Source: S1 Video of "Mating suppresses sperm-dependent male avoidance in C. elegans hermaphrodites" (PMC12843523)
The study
The author places one adult hermaphrodite and one adult male on an agar plate with a small, thin bacterial lawn (about 10 mm across), films them, and uses image analysis to measure speed when the animals are apart and when they touch. The study tests how the hermaphrodite's reproductive state affects her response to males.

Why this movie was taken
It is a representative wild-type pair, an N2 hermaphrodite and a him-5 male (him-5 is used as a source of males), chosen to show a period of physical contact with fast movement. During contact the software treats the pair as one outline, so the video is used to look at each animal's part in the movement. Single greyscale camera view, no fluorescent marker. Males are smaller than hermaphrodites. Recordings were made at one frame per second; the movie plays at 2x speed. There is no printed clock. Scale bar 1 mm.

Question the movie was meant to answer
When the two animals move while touching, how is each positioned and moving relative to the other, and does one of them lead?

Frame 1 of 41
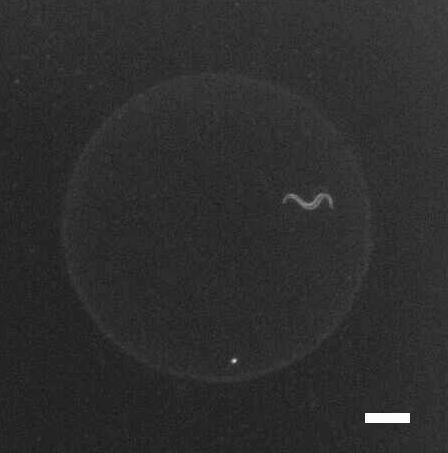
The system is a mating pair of adult *C. elegans* on a thin bacterial lawn. The hermaphrodite makes her own sperm and can self-fertilise, so mating is optional for her. The male depends on it: in other studies, sensory rays in his tail detect her by contact, and he presses the tail against her, backs along her body and searches for the vulva (PMC3618225, PMC9802279). She can resist by sprinting away. Each animal crawls by passing dorsoventral bends along its body, as motor neurons alternately contract muscle on opposite sides. The experiment asks whose undulation drives fast movement during contact, because tracking merges the two into one outline.

The pair is very probably already in contact. Only one worm-shaped outline lies on the lawn, well inside its border, and its contour runs to roughly 1.5 mm, too long for a single adult. Its middle third is clearly wider than the rest and splits into two parallel pale strands, as expected of two bodies lying side by side with matching bends, while both ends are single and narrow. The regular S-shaped wave is the posture of a crawling worm rather than a coiled or turning one. A single frame cannot show direction, speed, which end is a head, or who leads.

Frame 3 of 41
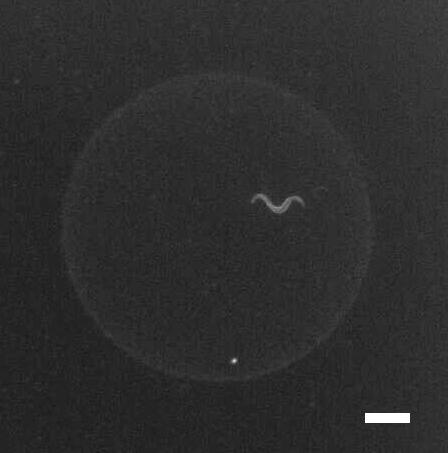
The pair is crawling fast. The leading end advances about 0.7 mm over two frames, roughly 0.35 mm/s if each frame is one second. Well-fed *C. elegans* on bacteria usually move much more slowly, so this resembles a sprint rather than feeding.

The thrust comes from a wave passing back from the leading end. That end makes a new, opposite bend at each step, so the posture inverts and then returns. Existing bends stay almost fixed on the agar while the body slides through them, with little slip. One cycle in about two seconds implies rapid alternation of muscle contraction on the two sides.

The widened, double-stranded stretch persists through the inversion, so two bodies are bending in phase. It ends about 1.1 mm behind the leading end, roughly one adult hermaphrodite's length, and the 0.4 mm left behind it is thinner. The larger animal is therefore probably in front, with the smaller male lying along her rear half and projecting behind her. The leading end is a head if this is forward crawling and a tail if it is backing; neither is resolved.

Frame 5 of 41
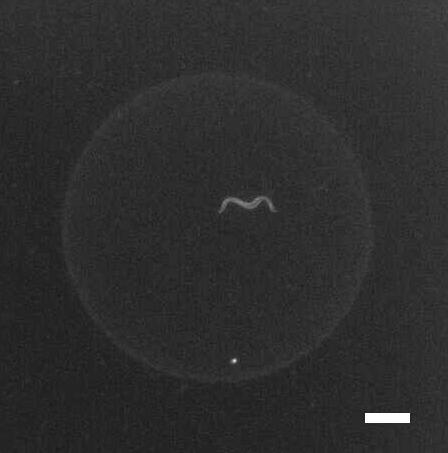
The pair keeps up its sprint, with a second full undulation that carries the leading end about 0.75 mm in two frames, near 0.38 mm/s. The posture inverts and returns as before, and the crest made behind the leading end stays at nearly the same place on the agar while the body passes through it. The motor circuit is therefore sustaining about one cycle every two seconds with good grip, rather than giving a brief startle. The newest bends are shallower, so the path is straightening slightly.

The trailing end gains only about 0.63 mm, and the contour lengthens from 1.5 to 1.6 mm. A single worm does not stretch that much, so the front animal is probably beginning to slide forward out of the overlap: the male follows and matches her bends but does not quite hold station. The doubled stretch still ends about 1.1 mm behind the front, which fits a smaller male pressed along the rear half of a larger leader. Neither head can be identified.

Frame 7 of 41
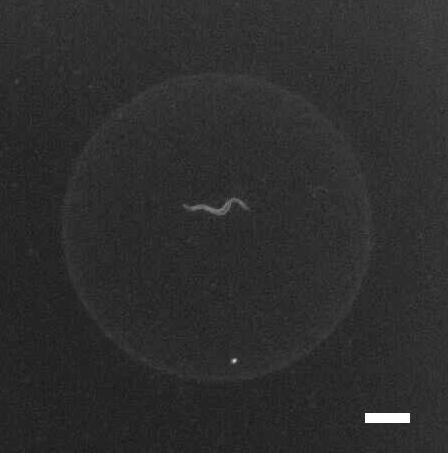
The sprint continues and is, if anything, slightly faster: the leading end gains about 0.8 mm in two frames, near 0.4 mm/s. The crest behind that end stays almost fixed on the agar while the body slides through it, so by now it bends the rear. The newest bend is much shallower, probably because the leading animal is swinging its front end less.

The rear end gains only about 0.6 mm, and even measured along its bends the outline has lengthened again, from 1.6 to 1.7 mm. The leader is therefore still outrunning her partner by a small margin, and their overlap shortens. The doubled strands travel with the body, staying at 0.8 to 1.2 mm behind the front whether that stretch is curved or sloping, and the outline is widest there. This fits an overlap between two staggered animals better than edge brightness produced by a bend. The thicker animal in front, probably the hermaphrodite, sets each new bend and her partner follows in phase. Which end is her head remains unresolved.

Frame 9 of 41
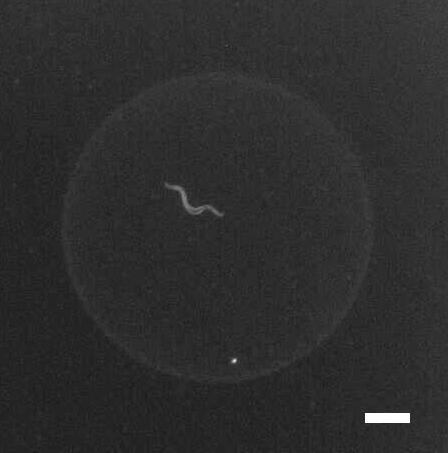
The leading animal steers the pair into a turn of roughly 50° without stopping, and the body behind follows its path. The front end first swings almost at right angles to the old heading, making a much deeper bend than the shallow ones just before. It then flexes the other way and runs along the new course. The deep bend stays close to that spot on the agar while the body feeds through it, and the trailing end now lies where the mid-body trough was two frames earlier. Each end moved about 0.6 mm, so the sprint slows only slightly.

The doubled stretch again sits behind the middle, now inside the curve, with a thicker single outline ahead and a thinner one behind. The contour stays near 1.7 mm, so the two staggered bodies keep their overlap through this part of the turn. The front animal, probably the hermaphrodite, chooses the direction and her partner conforms. Such steering suggests a leading head, probably using neck muscles to deepen the bend, but the head itself cannot be resolved.

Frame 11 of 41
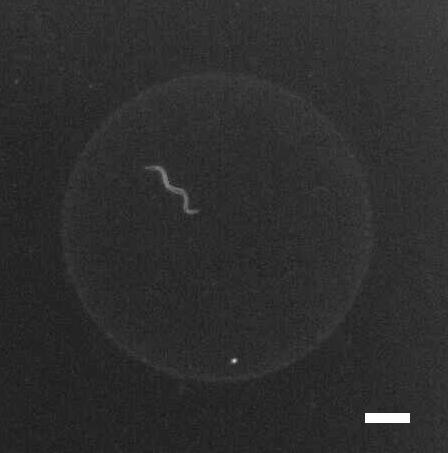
The pair completes its turn and runs straight on the new course, with the rear now bending where the front bent before it. The deep steering bend stays almost fixed on the agar while the body slides through it, until only the trailing tip lies beyond it. The front end swings one way, then back, giving another full cycle in about two seconds. It advances about 0.6 mm, near 0.3 mm/s. The sprint has therefore eased from its peak, but the rhythm holds, so the turn probably did not interrupt the motor program.

The contour lengthens again, from about 1.7 to 1.8 mm, as the pair leaves the curve. The doubled stretch just behind mid-body narrows and its strands become hard to separate. Together these mean that the overlap is shrinking: the leader is again sliding forward past her partner, whose front end is slipping back along her rear half toward her trailing end. He still makes no independent bend. The front animal continues to set the path.

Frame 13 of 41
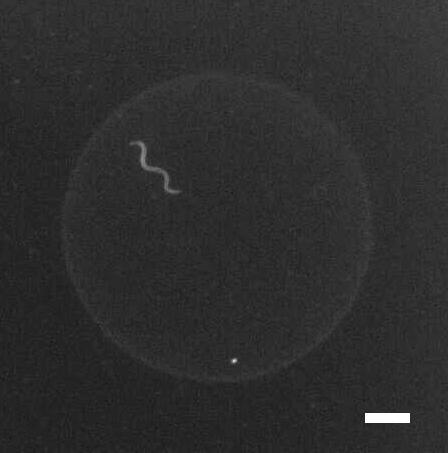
The pair keeps its forward run going on the new course, making another full undulation in about two seconds. The front end swings one way and back, gaining about 0.6 mm (near 0.3 mm/s), so the sprint has held its reduced pace since the turn. Bends made near the front now sit in the rear half at nearly the same spots on the agar, so each stretch of body still follows the path the front laid down. The newest bends are deeper than the last, probably from stronger contraction of the front muscles.

The trailing end gains slightly less than the front, and the outline reaches nearly 1.9 mm, about 0.4 mm longer than at the start. No adult worm stretches by a quarter, so the two animals have been sliding toward an end-to-end arrangement, the follower losing about a tenth of the leader's speed. The doubled strands reappear briefly behind the middle, then fade, and the outline there is no longer wider than elsewhere, as expected if little overlap is left. The front animal still leads, now about 0.8 mm from the lawn border.

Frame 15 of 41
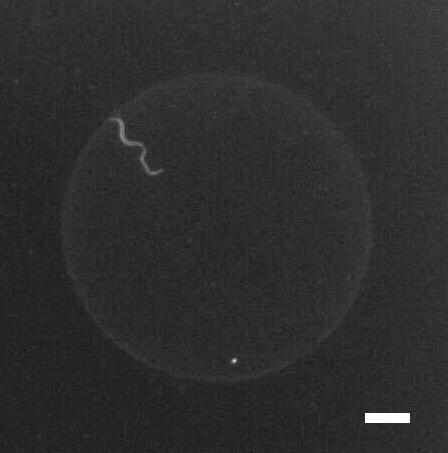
The front animal runs on to the lawn border, its leading end gaining about 0.7 mm in two frames, while the trailing end gains slightly less. The pair still completes one undulation in about two seconds, and the rear follows roughly the track the front laid down, so it is still being led or towed rather than steering.

The contour lengthens further, from about 1.9 to 2.0 mm, which continues the slow slide and leaves the two animals almost end to end. A sharp, narrow kink now breaks the smooth wave behind the middle: the rear animal no longer shares the leader's curve, so their mechanical coupling is probably failing. Ahead of the kink is a thicker, brighter body of about 1.2 mm; behind it a thinner stretch of about 0.8 mm. These proportions suggest a leading hermaphrodite with the smaller male trailing, his front end now touching only her rear tip, though exact ends are unresolved.

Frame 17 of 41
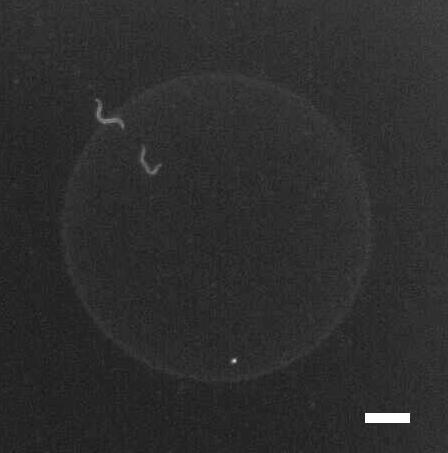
The pair separates as the front animal crosses the lawn border, resolving the single outline into two. The front one, thicker and about 1.1 mm long, is probably the hermaphrodite; the thinner one behind, about 0.9 mm, is probably the male. A gap of about 0.3 mm is already open one frame after the last contact. Their summed length matches the 2.0 mm contour, so they were almost end to end when contact broke, and the break ended a gradual slide rather than a sudden escape.

She keeps undulating at nearly 0.3 mm/s and carries her front half beyond the border. Her speed barely changes without him, which suggests that her own motor program powered her sprint and that he added little drag. He still follows her for one frame, more slowly, then retraces his track away from her, so the gap widens to about 0.6 mm. If his tail faced her, as in mating, he had been backing after her and has now switched to forward crawling; if his head did, this is a reversal.

Each animal alone is narrower than the doubled stretch seen during contact, which confirms that stretch as an overlap of two bodies.

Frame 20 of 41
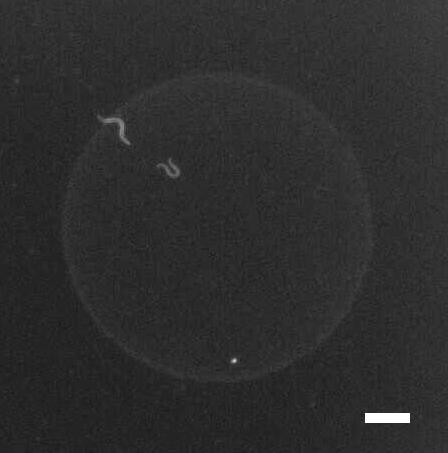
The hermaphrodite ends her sprint at the lawn border and backs up. Her rear end now leads onto the lawn, and she slides back through bends that stay almost fixed on the agar, retracing about 0.4 mm in two short steps with a near-pause between them. Driving the same body wave the other way means control has probably switched from forward to backward motor circuits. Worms on food often reverse on meeting bare agar, but losing the male's touch could also have removed the drive to flee; the two coincide here. The sprint therefore did not long outlast contact, though she had carried it briefly on her own.

The male first crawls farther away, then throws his leading end into a tight hairpin. Such a turn is typical of a head, which would mean he had been backing after her tail-first, as males do in mating. A curled mating tail remains possible. His turn and her backing trim the gap from about 0.9 to 0.8 mm, without contact.

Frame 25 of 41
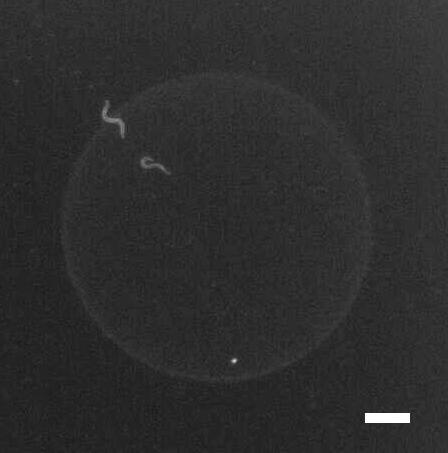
Each animal changes course on its own. The hermaphrodite backs up about 0.2 mm more, almost stops for two frames, then crawls forward again at roughly 0.2 mm/s. Her front end swings to a new heading and again crosses the lawn border. A reversal, a pause and a redirected restart suit a head leading, and resemble ordinary lawn-edge behaviour more than her earlier sprint.

The male crawls continuously at about 0.3–0.5 mm/s through a chain of tight turns. One brings his leading end within 0.3 mm of her rear, the closest approach of this interval. He does not touch her: his leading end folds back on itself, and his whole body follows it round that bend, which stays fixed on the agar, so he runs off the opposite way and the gap reopens to about 0.6 mm. The same end leads through every turn, which makes it probably his head and fits forward crawling in a local search for a lost partner. The other end, which faced her when contact broke, is then probably his tail.

She restarts as he nears, but with no visible touch; a distant cue is possible, though her pause may simply have ended.

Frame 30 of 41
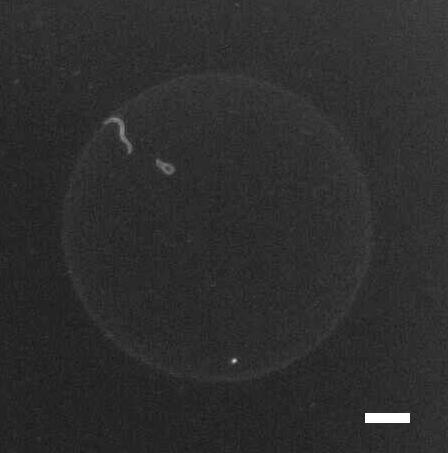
The hermaphrodite repeats her border behaviour: she carries her front half over bare agar for one more step, then backs onto the lawn by about 0.6 mm over four frames, roughly 0.15 mm/s. Her rear again leads and her body slides back along its own bends. No contact was lost this time, so leaving food is the likelier trigger, probably switching her motor circuits to backward drive; reversing is the commonest response when a worm pokes its head off a lawn (PMC10752585). The reversal also carries her toward the male, which weakens my suggestion that a distant cue from him made her restart.

The male's leading end, probably his head, turns once more and keeps circling until it crosses his own body, while his rear is drawn into the same curve. His search thus stalls as a closed loop. He holds it for four frames, the ring fixed on the agar while the free tip pushes out and withdraws by about 0.15 mm. That is longer than a usual turn. His tail now lies against his own body and may be responding to that contact as if to a partner, but a stalled head turn is possible. The gap widens to about 0.9 mm, then shrinks to 0.6 mm, mainly through her backing.

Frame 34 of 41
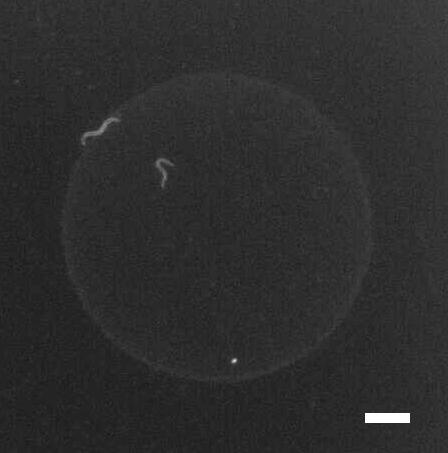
The hermaphrodite switches back to forward crawling and now follows the lawn border. Her deep front bend stays nearly fixed on the agar while her rear slides up to it, so the wave again runs backward from the leading end. That end gains about 0.65 mm in four frames, near 0.16 mm/s, roughly half her contact sprint and with no visible touch. It reaches just past the border, then bends back along it instead of triggering another reversal. She is probably using head sensing of the food edge to steer, and the male's nearness need not be involved.

The male stays folded on himself for three more frames while his loop widens into a closed ring and one end tucks inside. Within the next frame he unwinds: his body slides round the upper arc of the ring, which stays fixed on the agar, and his leading end runs out onto the lawn as the other end is pulled along the arc. He leaves in the direction in which he was circling when the loop formed, so this looks like a stalled turn resuming. A tail that scanned his own body and then let go would also fit. His delay while she leaves widens the gap from about 0.6 to 1.2 mm.

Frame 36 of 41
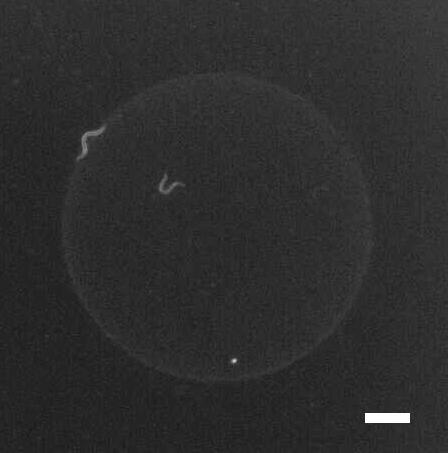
The male completes his exit from the loop and crawls off, moving away from the hermaphrodite. The hooked end is drawn round its own bend and trails. His opposite end leads, curls sharply and strikes out on a new heading, and that second bend stays almost fixed on the agar as his body slides through it. The leading end is probably his head, with the tail pulled free behind, though this fits release from self-contact and the exit from a coiled turn equally well.

His trailing end travels about 0.7 mm along his track in two frames, near 0.35 mm/s. Alone, he briefly matches the pair's contact sprint, so he could have kept up under his own power; my earlier "led or towed" need not mean passive dragging.

The hermaphrodite keeps following the lawn border at about 0.2 mm/s, still well below that sprint, without reversing. The gap widens from about 1.2 to 1.6 mm, and neither visibly responds to the other.

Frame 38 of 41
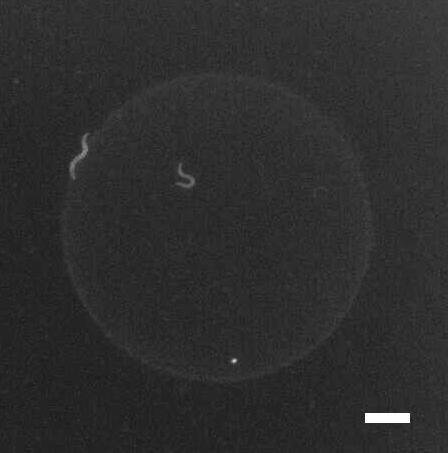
The male keeps crawling but abandons his course away from the hermaphrodite, looping back in a tight turn. His leading end curls sharply, folds back past a right angle and then flexes the other way. The deep bend stays nearly fixed on the agar while his body slides through it, and his trailing end follows the same track at roughly 0.35–0.4 mm/s. This is locomotion, not another stall, and probably forward crawling with the head steering. Repeated sharp turns over a small area fit local search, so his exit in my last note was not a committed departure. His new course is not aimed directly at her, so this does not show that he senses her.

The hermaphrodite keeps tracing the lawn border at about 0.2 mm/s. Her front swings just outside it and back in, and her tail follows through the same bends, consistent with steering by the food edge. The gap grows from about 1.7 to 2.1 mm without contact, and she neither sprints nor reverses.

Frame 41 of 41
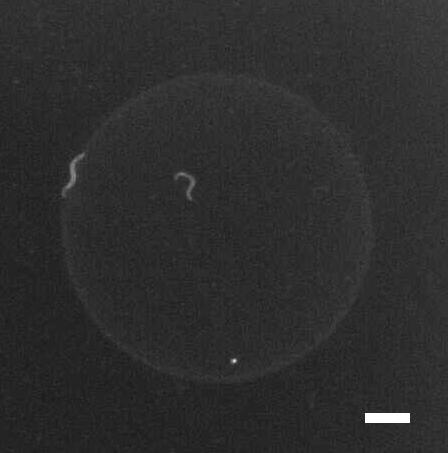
The male cuts his new run short and reverses. He first gains about 0.4 mm with his rear following the old bend, then backs along his own track at roughly 0.15–0.25 mm/s, with the bend nearest his rear nearly fixed on the agar. In the last frame his former front end leaves that track and swings sideways by about 0.4 mm. A reversal with such a swing suits a head beginning to reorient, and extends his local search, though his head is still unresolved.

The hermaphrodite follows the lawn border another 0.45 mm, slowing from about 0.2 to under 0.1 mm/s. The gap stays near 2 mm, without contact.

She is thus much slower apart than in the 0.3–0.4 mm/s contact run, where the probable hermaphrodite led and the male trailed. This fits her driving an escape, but lawn-edge behaviour also slows her, and the movie does not show contact beginning, so one pair cannot establish that touch triggered it.

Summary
A *C. elegans* pair in contact moves by dorsoventral body waves, which either partner's motor circuit could drive. At one second per frame, the pair sprinted from 0 to about 14 s (frames 1–15) at 0.3–0.4 mm/s. It made one undulation about every two seconds, and the rear followed the bends set by the front, even through a roughly 50° turn at about 6–10 s. Over this run the joint outline lengthened steadily from about 1.5 to 2.0 mm, so the partners slid from a half-body overlap to end to end, the follower losing roughly a tenth of the leader's speed.

By 15 s (frame 16) they had parted at the lawn border. The thicker front animal, probably the hermaphrodite, briefly kept her pace without him. She then reversed twice at the food edge and followed it at about 0.2 mm/s or less. The thinner animal, probably the male, crawled through repeated tight turns, came within 0.3 mm of her, stayed looped on himself from roughly 26 to 32 s, then crawled, turned and reversed, probably searching. Contact did not resume, and the gap ended near 2 mm.

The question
The movie largely answers this. The probable hermaphrodite led and the male trailed, lying along her rear half and projecting behind her, moving in the same direction. Frames 1–10 show a widened, double-stranded stretch at about 0.8–1.2 mm behind the front, wider than either animal alone, with a thicker body ahead and a thinner one behind. Frames 7–11 show the front steering through the turn and the rear following its track. Frames 15–17 confirm the order, because the outline resolves into a larger animal in front and a smaller one behind, and she runs on without him. His contacting end slipped from about her mid-body to her rear tip. Probably it was his tail: after contact broke he crawled off with the opposite end first, and that end apparently led through his later turns, so he had probably been backing after her. Heads and tails are not resolved directly. The start of contact is not shown, so this movie cannot establish that touch triggered the sprint.

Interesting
1. The trailing animal kept the leader's rhythm and path through a sharp turn, although he lost ground steadily. The male may match her bends by tail touch, or be guided mechanically by her body. I am moderately sure of the coupling and unsure of its cause. Higher-magnification filming of males with impaired ray neurons could separate these.

2. Contact broke as she reached the lawn border, and her sprint ended soon after. Because the overlap had been shrinking since the start, simply outrunning him can explain the break, and the border may be incidental to it. Her slowing could reflect the food edge or the loss of touch. Comparing where pairs separate on lawns of different sizes, and on uniform food, would test this.

3. After losing her, the male stayed looped on himself for about seven seconds. His tail may have treated his own body as a partner, or this was a stalled turn, since the loop formed and opened in the same direction of crawling. The smaller animal also closes into a lasting ring after losing contact in another recording of this study (S2 Video), so it may be a recurring part of male search. I do not favour either cause strongly. Resolving his tail, and comparing males with and without recent contact, would test it.

